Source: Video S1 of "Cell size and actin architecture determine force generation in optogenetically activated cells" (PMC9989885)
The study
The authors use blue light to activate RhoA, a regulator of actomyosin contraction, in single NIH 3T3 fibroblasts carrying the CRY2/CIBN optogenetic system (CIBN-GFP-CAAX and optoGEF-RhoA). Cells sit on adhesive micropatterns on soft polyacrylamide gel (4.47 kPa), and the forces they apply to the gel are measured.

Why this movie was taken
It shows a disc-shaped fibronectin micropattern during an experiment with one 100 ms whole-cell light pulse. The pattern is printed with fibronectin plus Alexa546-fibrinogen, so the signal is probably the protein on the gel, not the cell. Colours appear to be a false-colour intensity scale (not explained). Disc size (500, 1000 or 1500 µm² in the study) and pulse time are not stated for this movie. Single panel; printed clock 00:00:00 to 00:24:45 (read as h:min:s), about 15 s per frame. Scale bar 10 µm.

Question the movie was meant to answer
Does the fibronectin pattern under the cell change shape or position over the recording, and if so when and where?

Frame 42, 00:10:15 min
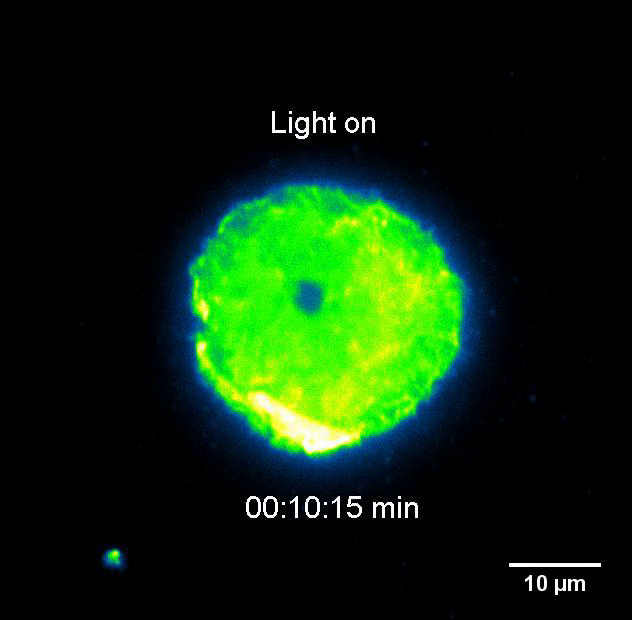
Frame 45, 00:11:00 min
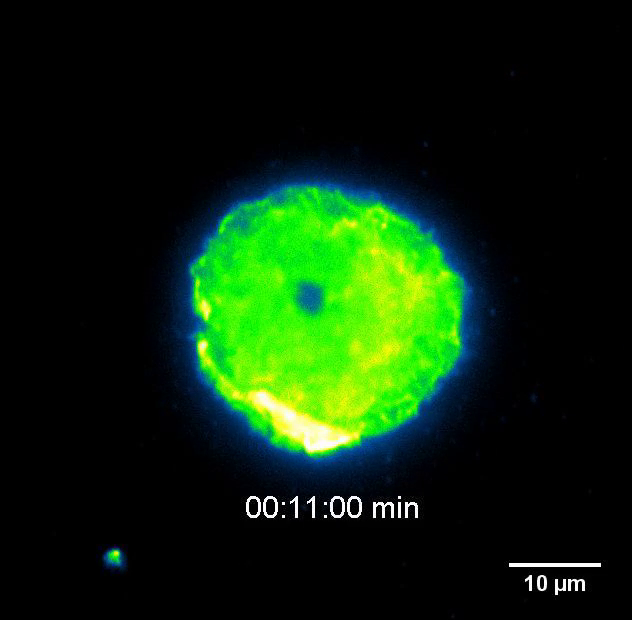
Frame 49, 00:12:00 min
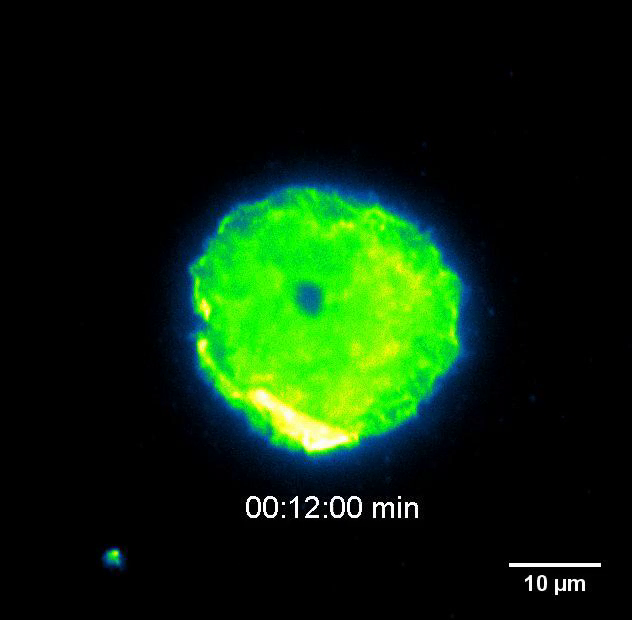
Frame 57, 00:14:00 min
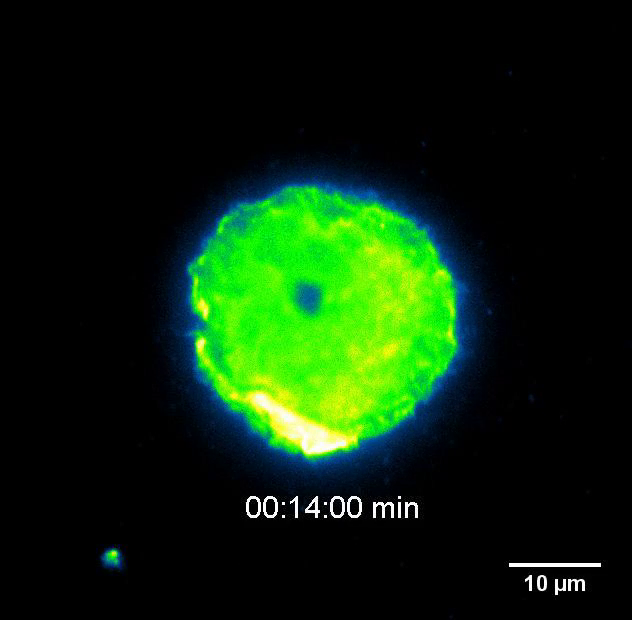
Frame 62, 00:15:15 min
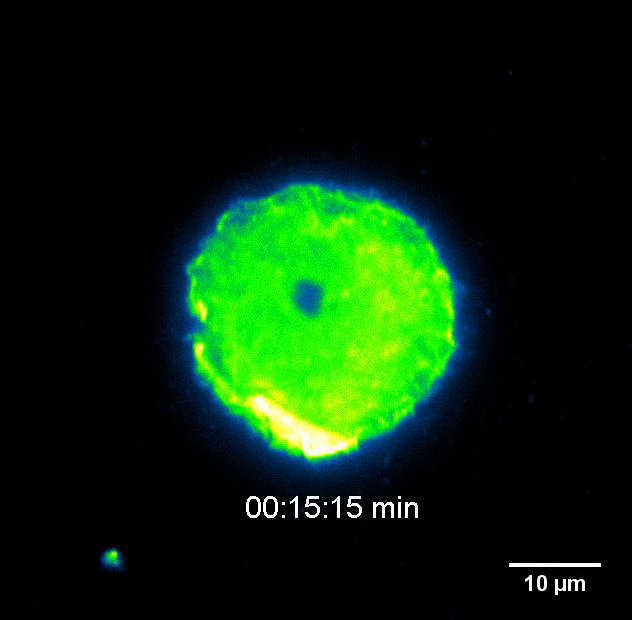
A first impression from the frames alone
Label brightening at the pulse decays over minutes and may partly report optoGEF recruitment rather than matrix. The island brightens by about 30% at 'Light on' and fades over the next several minutes, and the protein-poor spot also looks less dark at first. The notes call this mainly optical because outside specks brighten too. In commonly used versions of this system, however, the CRY2 GEF carries mCherry, which an Alexa546 channel would excite. Its arrival at the basal membrane and release over about five minutes would give a step and decay of this kind. The background does not state the tag here, so this is a guess. If correct, the movie contains a hidden record of activation alongside the strain.

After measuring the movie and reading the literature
Pattern brightens mostly because it is squeezed
In this one movie, the protein pattern under a cell brightens by about 30% at a light pulse, mostly because the contracting cell squeezes it while the whole image also gets brighter, and the few percent left over do not follow the timing expected of the light-recruited activator.

Limits first: this is one island, one pulse and one movie. The two decisive controls, a bare pattern through the same pulse and optoGEF cells on unlabelled pattern, are not available, and the false-colour scale had to be inferred.

The brightening is real. The island core rises about 29% between frames 41 and 42, stays high for about four minutes and returns by about frame 76. All eight sectors brighten, by 25-37%; the largest rise is at the bottom, not on the flank opposite the notch. The protein-poor spot is relatively less dark only briefly.

The reader's guess about the tag was good: the original optoGEF-RhoA carries CRY2-mCherry, recruited in under 10 s and released over about 5 min. I found no tag or imaging filter in the source paper.

Two ordinary effects cover most of the step. The cell squeezes its pattern: core area falls to 0.904 of baseline at frame 42 and 0.878 at frame 49. Debris about 16 µm off the island, with no cell on it, also brightens by 8-14%. Using the scale that best equalises pre-pulse flicker, these leave 1-8% at frame 42. Frame 1 is likewise brighter and smaller, before any pulse in the movie.

The leftover is not nothing. It is 4-13% at frames 48-50, and a model with the compression exponent fixed at 1, trained outside the response, underpredicts by 4-7% at frame 42 and 6-10% at frame 50. With a free exponent the prediction is unstable, overshooting in the core and undershooting in the centre. But a recruited activator should peak at once and then fall, and this leftover grows with every colour weight tried. A 5-min release term includes zero in three of four fits; one central fit is positive, 0.067 [0.023, 0.126]. Spot against ring allows 3.5% of uniform glow at frame 42, hardly above pre-pulse extremes, and under 1% on average over frames 44-60. Non-uniform mCherry would escape that test.

The sharpness of the step is suspect. Frame difference jumps fivefold and 61% of the shrinkage falls in one nominal 15 s interval, whereas the paper's mean strain energy climbs over minutes (Fig 1g; Fig S1f). A gap in acquisition is inferred, not shown.

None of five other movies opened shows this channel. The paper reports the contraction but not label brightness. Verdict: mostly compression plus an optical change; a few percent is unassigned.

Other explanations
1. mCherry-optoGEF at the basal membrane (about 10% that it contributes more than 3% of island signal).
FOR: the original construct is CRY2-mCherry, recruited in <10 s, released over about 5 min. An unexplained few percent remains. A 5-min decay term is positive in 1 of 4 fits (centre with debris integral: 0.067 [0.023, 0.126]); a 7.2-min term is positive in 2 of 4 (0.058 and 0.092, both centre).
AGAINST: the 5-min term includes zero in 3 of 4 fits. Uniform glow from spot versus ring is 7.7 units (3.5% of ring) at f42 and 4.9 at f43; f44-60 averages 1.8 (SD 2.1), under 1% of ring. Pre-pulse values reach 6.8 in size, so even f42 hardly stands out. The ratio leftover grows when release should lower it.
LIMIT: membrane signal need not be uniform, and a signal spread in proportion to the label would escape the spot test.

2. Optical change alone (about 10%). FOR: debris jumps in the same frame. AGAINST: debris is back to baseline by f49-51 (1.00 peak, 0.95 integral) while the core is 1.24.

3. Photochemistry of Alexa546 (<5%). Untested; would not explain frame 1 or the shrinkage.

4. Repeated frames or bleaching: no duplicates (minimum difference 8.1); linear drift is in the fits.

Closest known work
Nearest: PMC5309899 (opened by keyword). Same optoGEF-RhoA/CIBN-GFP-CAAX system; mCherry recruitment (<10 s) and release (about 5 min) measured directly. Differs: no labelled pattern with the signal mixed into it. What is left as new here is only an unreported brightening of a pattern label in one movie, most of it ordinary.
PMC5477492 (opened by keyword): mCherry-tagged LOV-based GEF in NIH 3T3; different dimerizer.
PMC10511242 (opened by keyword): micropatterned-gel optogenetic work with Alexa488-fibrinogen; no mCherry passage found.
PMC3731345 (opened by keyword): fluorescent micropattern as position reference for traction work; no brightness-as-strain result in passages read.
Four searches (18, 19, 27, 35) showed no report of GEF bleed-through in a pattern channel; weak evidence of absence.

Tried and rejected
Dense optical-flow strain maps were noisy and failed near the saturated band, so affine fits were used. The first debris crop missed the object. Specks and outer halo were not used quantitatively (too dim, halo-contaminated, near the clipped display floor). My earlier reading that the spot offset at f42 was about 3 SD is withdrawn: pre-pulse values reach nearly the same size. Free-exponent extrapolation was unstable. Debris sharpness did not show a focus change. J was interpolated mostly from every fourth frame.

